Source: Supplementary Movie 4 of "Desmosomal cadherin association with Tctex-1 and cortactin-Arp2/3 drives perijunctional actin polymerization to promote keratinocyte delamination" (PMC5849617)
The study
The authors examine how Dsg1, a cell-cell adhesion protein of the epidermis, relates to the actin cytoskeleton, to tension at cell junctions and to the position of cells in epithelial layers. They use human keratinocytes and also MDCK cells, a simple epithelial line that does not normally make Dsg1.

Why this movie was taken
It is the GFP control, to be compared with a companion movie of MDCK cells expressing Dsg1-GFP. Cells were introduced to GFP only; green is GFP fluorescence and marks expressing cells, overlaid on a grey transmitted-light image. Cells were seeded to confluency on porous Transwell inserts (0.4 µm pores), grown for 24 h, then filmed live with a 40x objective, one image every 5 min for more than 12 h. Single panel; no clock or scale bar is visible in the frames seen.

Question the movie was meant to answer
How do the cells of a confluent MDCK sheet expressing only GFP behave over many hours, and do any leave the layer?

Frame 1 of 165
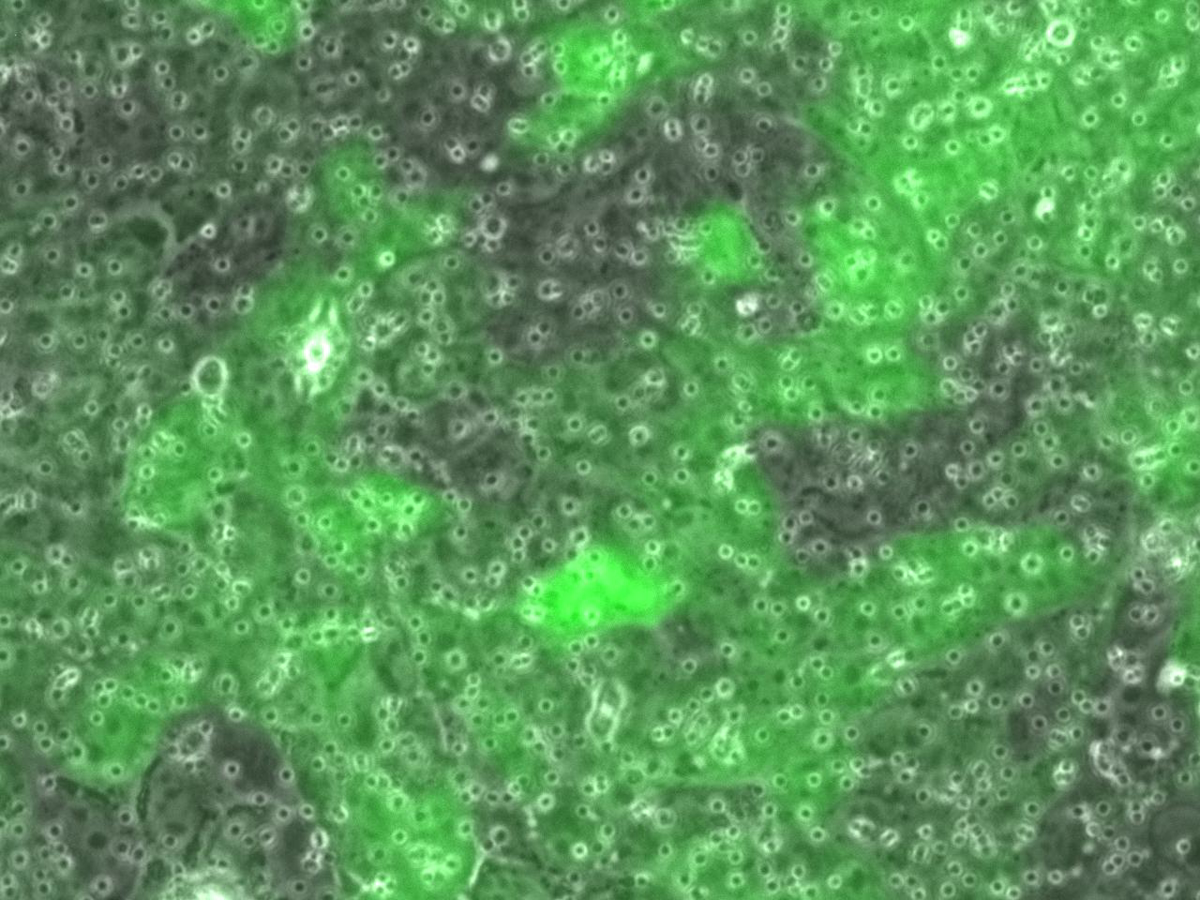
MDCK cells, a kidney-derived line, form a one-cell-thick epithelium. E-cadherin adherens junctions coupled to actin, together with tight junctions and desmosomes, hold neighbours together, while integrins anchor each cell to the insert. In such sheets, crowding or apoptosis is known to trigger extrusion, in which contracting actomyosin in the cell and its neighbours squeezes it out apically while the gap is sealed. The companion movie asks whether Dsg1, which these cells do not normally make, changes junctional tension enough to push cells out of the layer. Here the cells received only GFP, which has no adhesive or cytoskeletal role, so this sheet sets the baseline rate of movement and cell loss.

At the start, the layer looks continuous and mostly flat, with no obvious gap. GFP fills whole cell bodies and varies widely, from one very bright, angular cell near the centre to broad dimmer patches and cells with almost none, probably reflecting uneven expression between cells. That brightest cell is spread against its neighbours rather than rounded, as expected of a cell still in the sheet. A few refractile bodies may be dying or already shed cells, but one frame cannot tell. The many small rings are filter pores, which hide most cell borders.

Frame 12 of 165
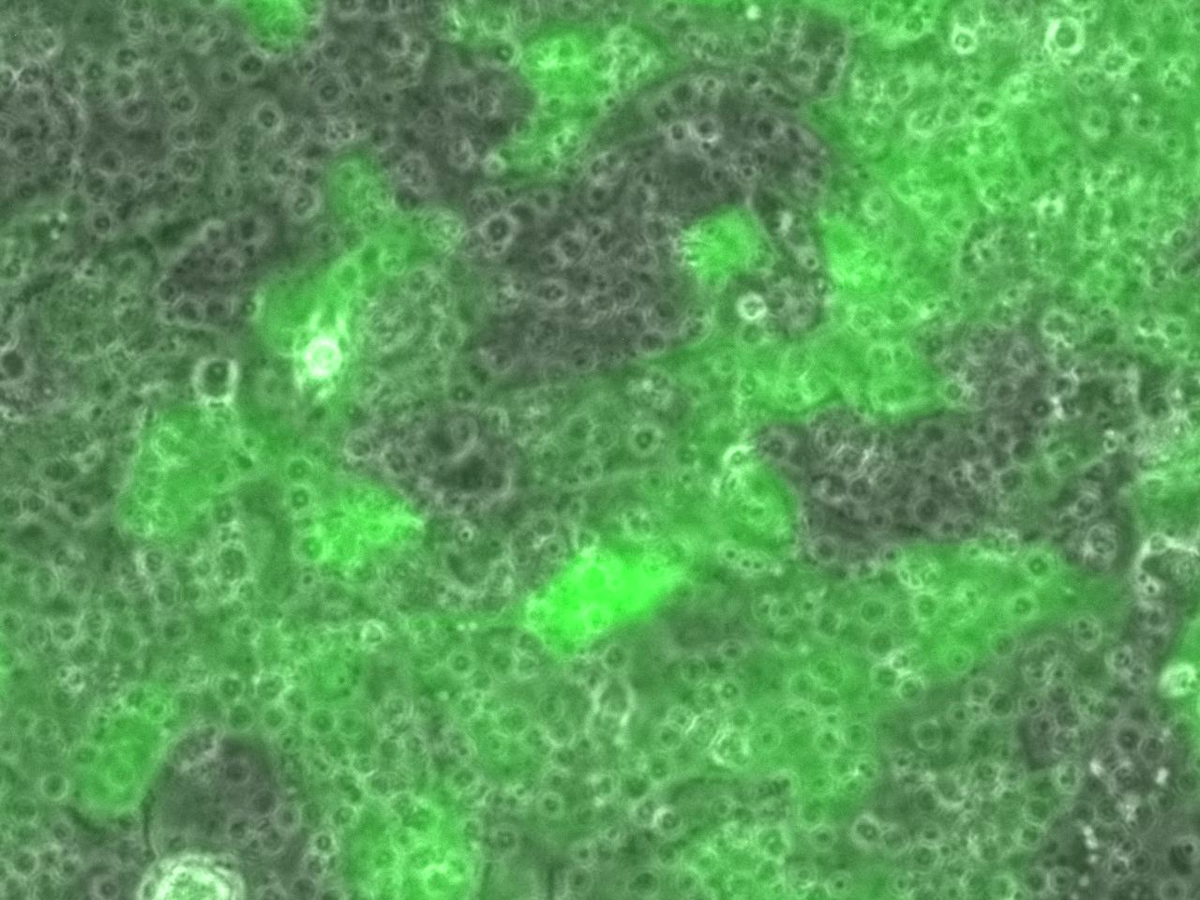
The MDCK sheet stays cohesive over these roughly 55 minutes, with cells changing shape while keeping their neighbours. The brightest GFP cell gradually shifts from an angular outline to a slanted, elongated one, staying spread and evenly filled. Such slow remodelling probably reflects actomyosin pulling on junctions, balanced by neighbours and by adhesion to the insert; a cell being extruded would be expected to shrink in area and round up. Elsewhere, GFP-rich and GFP-poor cells keep nearly the same arrangement, with only small movements of their boundaries, so the confluent layer is jostling rather than flowing.

No expressing cell clearly leaves the layer, and no gap opens. A rounded, refractile body beside the GFP-poor cell at the lower left is now more distinct. It could be a dividing, dying or already shed cell, but the last frame is focused at a different level, so its sharper outline does not show that it has just risen.

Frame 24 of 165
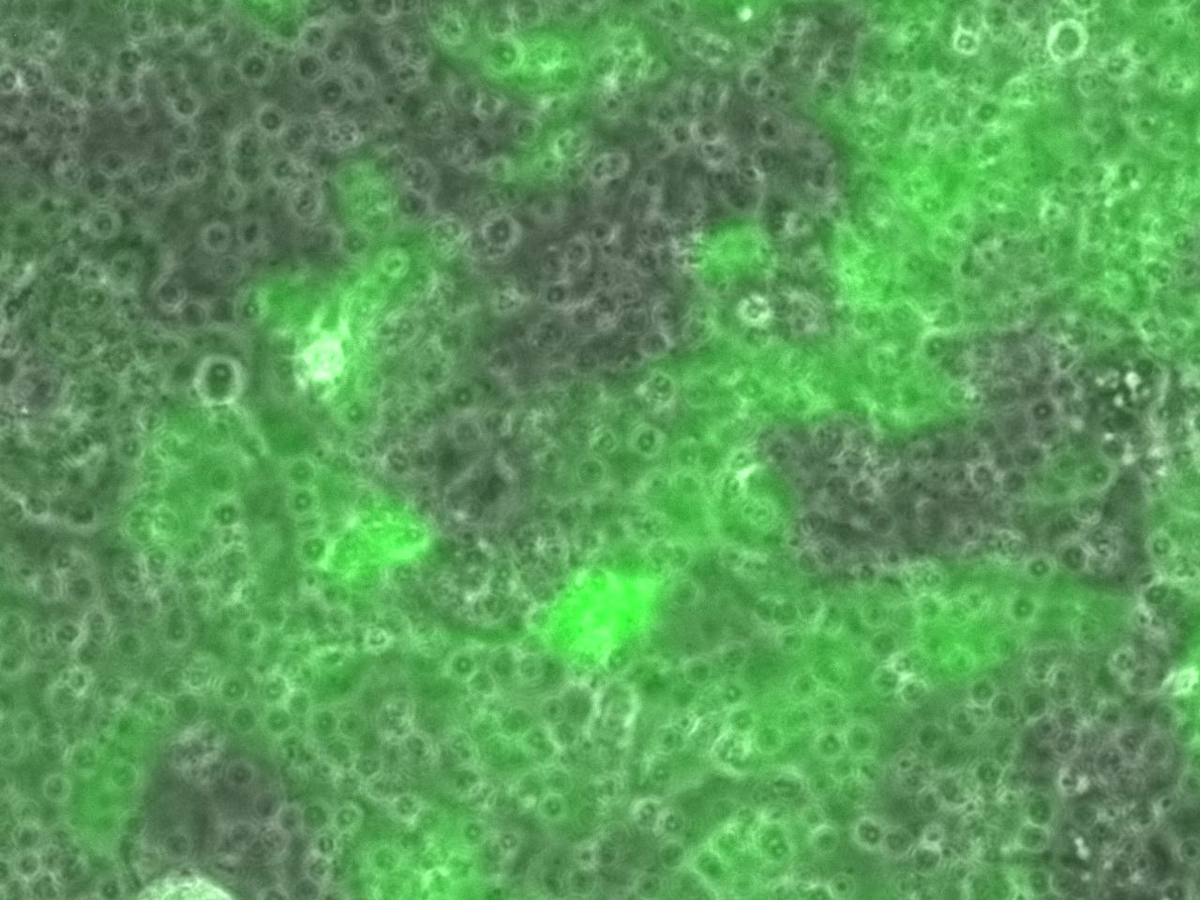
The sheet stays cohesive over this hour, but two of its strongest expressers draw in their edges. The brightest GFP cell gradually retracts its pointed end facing the upper right, going from elongated to short and blocky and losing roughly 15% of its area. Its neighbour to the left pulls in its broad, diffuse side and becomes a smaller, sharper and brighter patch. Cytosolic GFP in a cell that narrows and gets taller would look brighter without new synthesis, so this probably reflects actomyosin shortening the cells' edges while neighbours spread into the space. Shrinking area is compatible with early extrusion, but both cells remain angular and in contact with neighbours, so ordinary jostling or rounding before division is equally possible.

The GFP-poor patches keep their arrangement and no gap opens. The rounded body at the lower left slides relative to the fixed pores, suggesting it is loosely held, perhaps already shed. At the right, bright refractile granules gather over a patch that has lost GFP contrast; focus is steady by then, so they are probably real debris or the granular contents of an unhealthy cell.

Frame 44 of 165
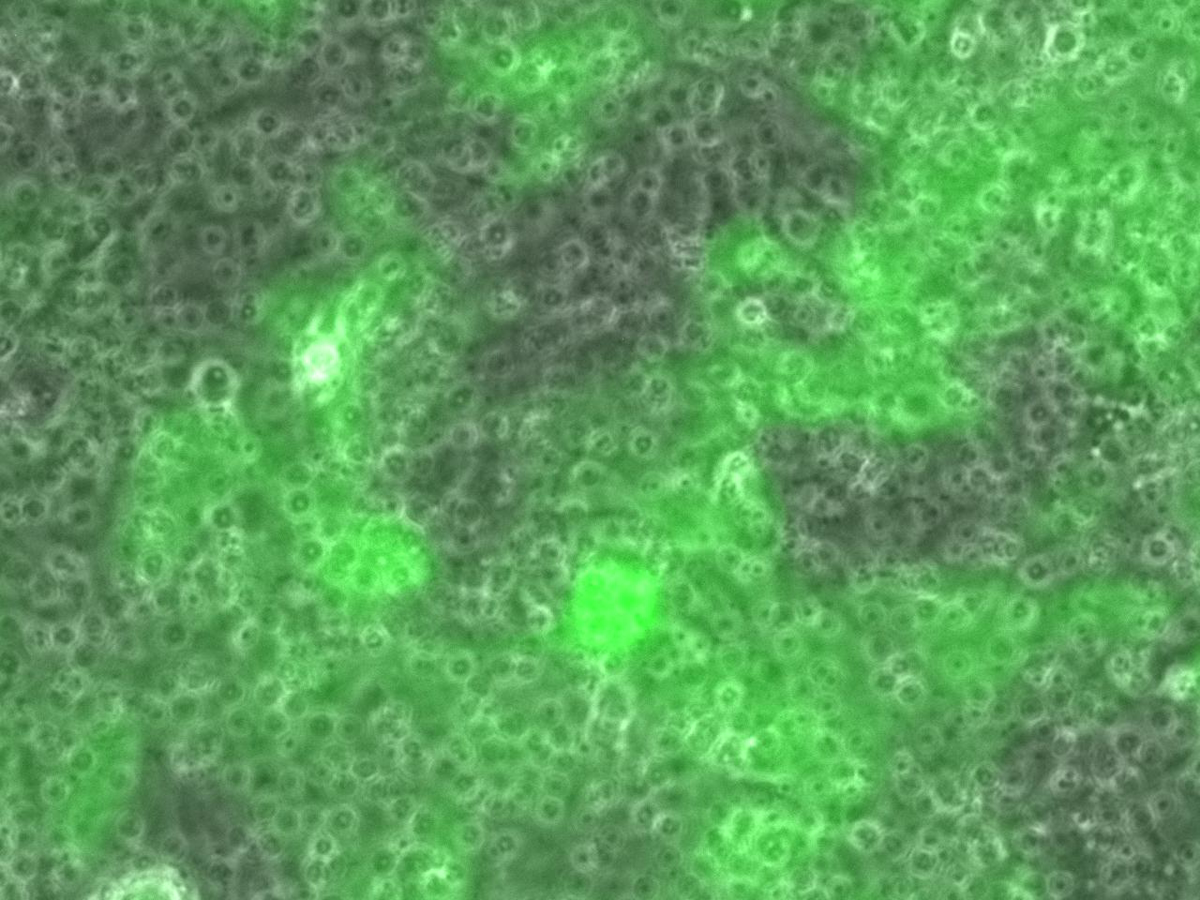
The sheet keeps remodelling without losing an expressing cell over these roughly 100 minutes, which weakens the idea that the two strong expressers were starting to extrude. The brightest GFP cell steadily trades its slanted outline for a compact, nearly square one, but keeps its area and gains no refractile halo. Its left neighbour first rounds up into its brightest, most compact form about an hour in, then fades and broadens, ending with roughly half as much area again as it began with. Rounding for division looks less likely, since neither cell splits. Probably tension is evening out around each cell as junctions shorten and lengthen, with neighbours taking up the slack; the neighbour's early brightening came while its area was no longer shrinking, so cell height is not the only thing that can be changing its GFP signal.

Expressing cells also shift nearby: the small GFP cell at the upper right of centre broadens, GFP-rich areas intensify below and to the right of the brightest cell, and the GFP-poor patch at the lower left narrows. These changes fit neighbours spreading or sliding. The rounded body there drifts further while the sheet stays closed, supporting loose attachment.

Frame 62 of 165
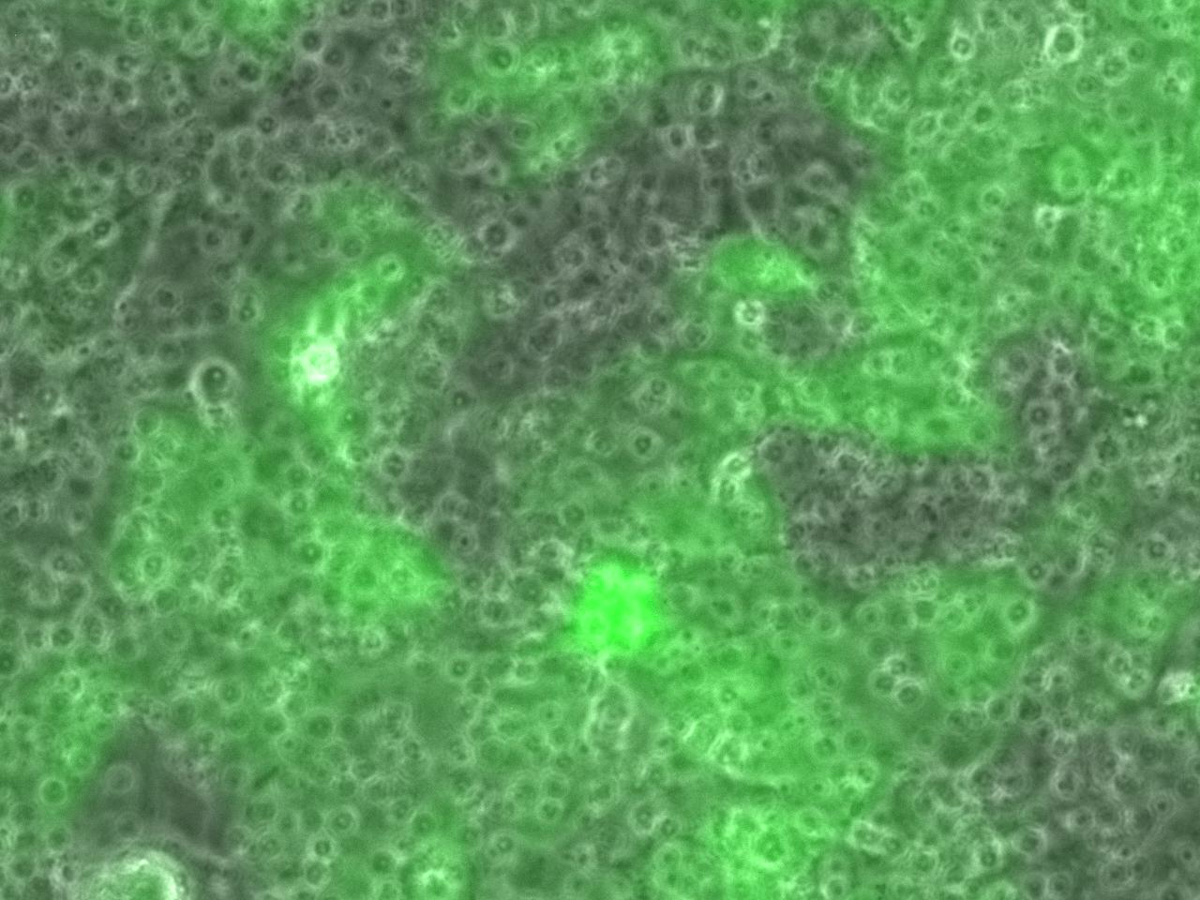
The sheet's contractions are proving reversible. Over these roughly 90 minutes, the strong expresser to the left of the brightest cell gradually spreads again, reaching a blunt point toward its right-hand neighbours and fading as it does so. That fits the earlier idea that its GFP brightened because the cell had narrowed and thickened, and it argues against committed extrusion. The brightest cell stays blocky and in place, with slightly ragged edges, so it probably still holds its neighbours under balanced tension.

Further right, a broad GFP-rich region advances slowly into the GFP-poor patch, while the small GFP cell above it becomes a sharper wedge as GFP-poor cytoplasm comes between it and the expressers beside it. Neighbours are probably trading contact area by remodelling junctions, with no gap opening. The scattered refractile granules at the right become a tighter, smaller cluster, perhaps debris being swept together or engulfed. The rounded body at the lower left shifts back and forth, so it is loosely held rather than steadily drifting. No expressing cell visibly leaves.

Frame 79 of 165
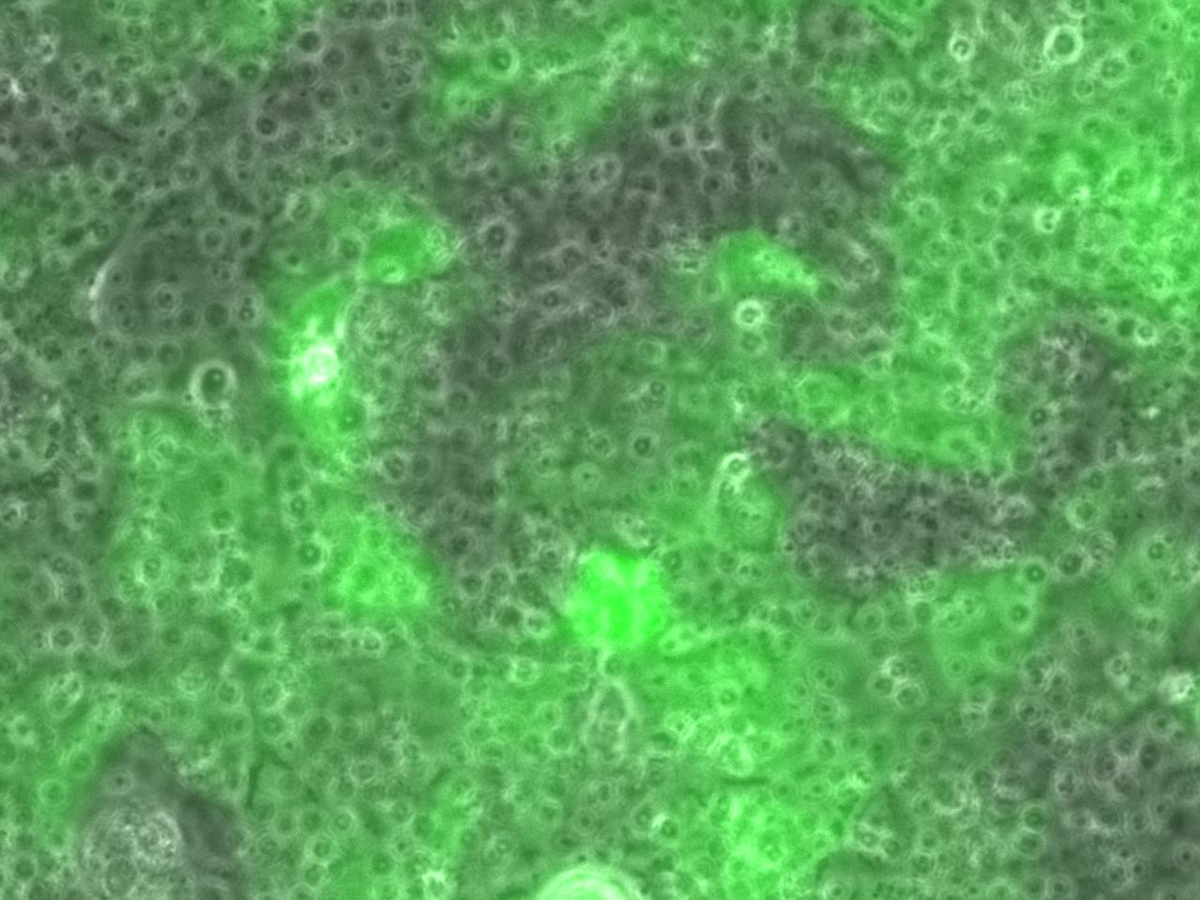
A GFP-expressing cell most likely divides within the closed sheet. The crescent-shaped expresser at the upper left draws in to a plump, brighter oval, then within about 10 minutes a furrow cuts the GFP signal at its middle by roughly 45%, leaving two lobes of similar size. The waist persists while the outer lobe stays compact, as expected of cytokinesis in the plane of the layer, which yields two cells without opening it. The cell never became fully round, so squeezing by neighbours remains a weaker alternative.

The lower-left body loses its GFP over about half an hour while its granular outline stays. Cytosolic GFP probably leaked through a failing membrane, as in the secondary necrosis that follows apoptosis when no phagocyte clears the cell (PMC8720079). As it fades, a smooth, GFP-containing round body comes into view farther along the bottom edge, so a bright body that overlapped the granular one and floated off is also possible; no extrusion is seen.

Elsewhere boundary movement goes both ways. At the upper left a phase-bright edge, probably a cell border or ridge, bows outward as if the cell behind it were spreading, and on the right two GFP-poor areas widen at the expense of GFP-rich territory. The brightest cell holds its place.

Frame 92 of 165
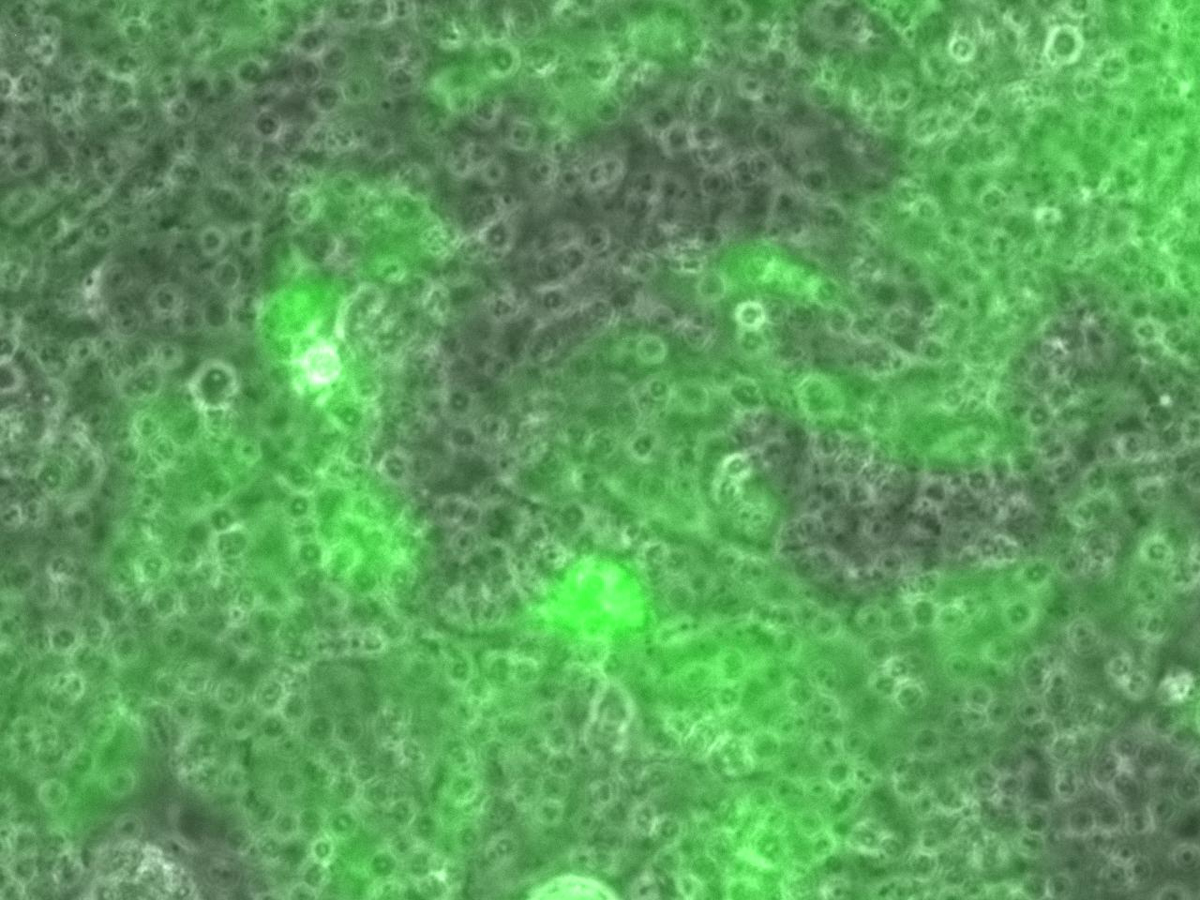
The sheet keeps trading cell shape without losing expressing cells over these roughly 65 minutes. The brightest GFP cell lowers its ragged top and gradually pushes out a tapered flank to the left, going from blocky to dome-like as its whole body shifts slightly that way. It stays broad with no halo, so it is probably spreading asymmetrically, gripping on one side while junctions remodel on the other. Its left neighbour again draws in its blunt corner and becomes more diffuse, a further reversal that fits fluctuating junctional tension rather than extrusion.

The two probable daughters of the crescent-shaped expresser stay separated and take on different shapes, which supports division. The one beside the refractile spot gathers its GFP into a compact, bright end, while the outer one fades steadily as it spreads back into the layer, as a cell flattening after mitosis would. GFP between them never recovers, so they are not one cell that was briefly squeezed.

The arched edge at the upper left fades from view, perhaps because the ridge relaxed. The granular lower-left body slides toward the bottom edge as GFP-containing cytoplasm brightens beside it; the smooth round body persists, and no gap opens.

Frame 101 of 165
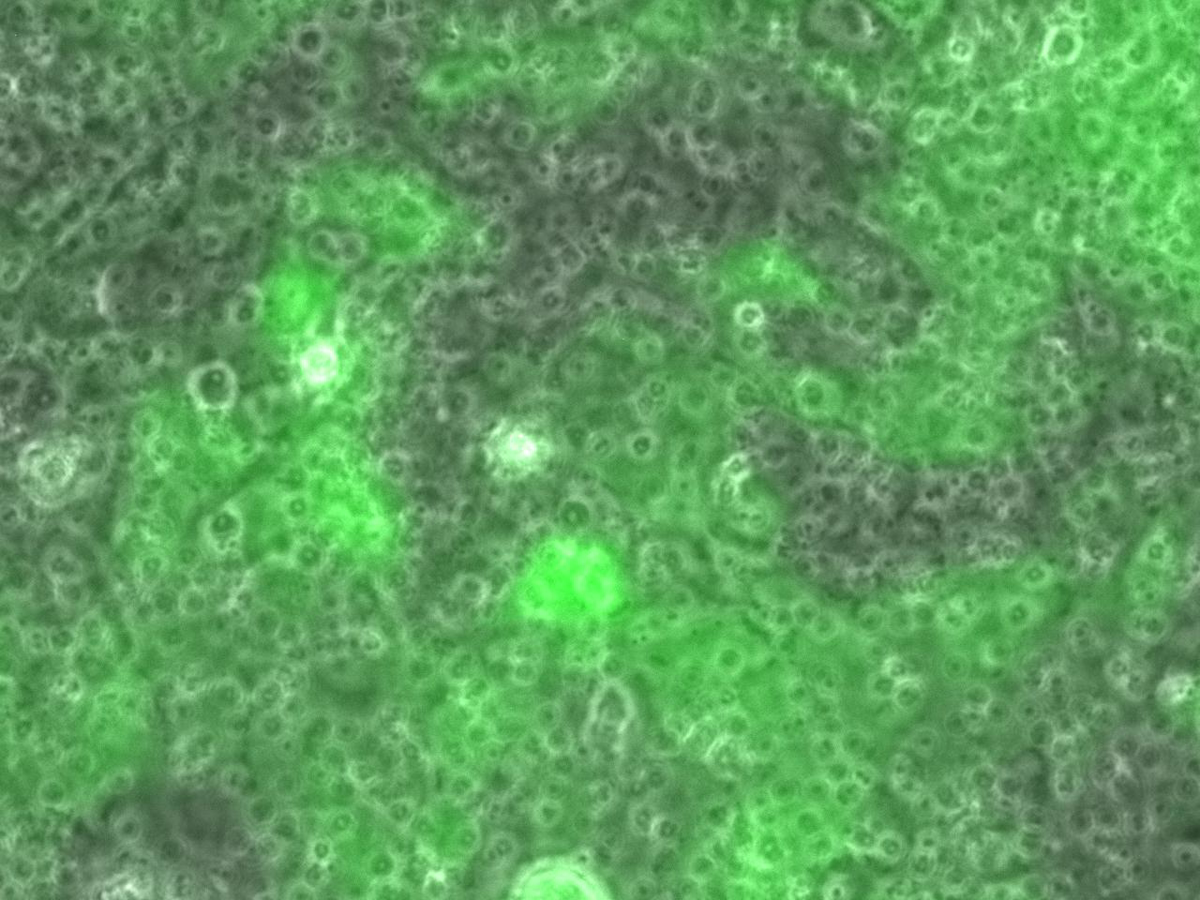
The layer now shows both sides of cell turnover, a division and a probable death. Lower down, a spindle-shaped GFP-containing cell rounds and brightens within about 15 minutes, stays round, then splits within one 5-minute interval into two compact bodies that dim and move apart as they spread. That sequence, about half an hour long, is what mitosis looks like; MDCK cells in a layer on a membrane round up and gain height to divide while keeping their tight junctions (PMC4696517), and no gap opens here either.

Above the brightest GFP cell, the layer first turns granular, then two refractile lobes appear, and five to ten minutes later only one ringed body remains, which becomes compact, bright and granular. Two lobes followed by one reverses the order expected of division, and the disturbance came before the lobes, so this is probably a cell blebbing and condensing as it dies, perhaps while being extruded; a loose pair landing there is less likely. It contains moderate GFP, about as much as the cells around it.

The brightest cell draws in its tapered flank while its body moves that way, so the flank probably led a short crawl. GFP-poor cytoplasm now lies between the crescent's two daughters. At the far left, a newly visible granular body shifts position, suggesting loose attachment.

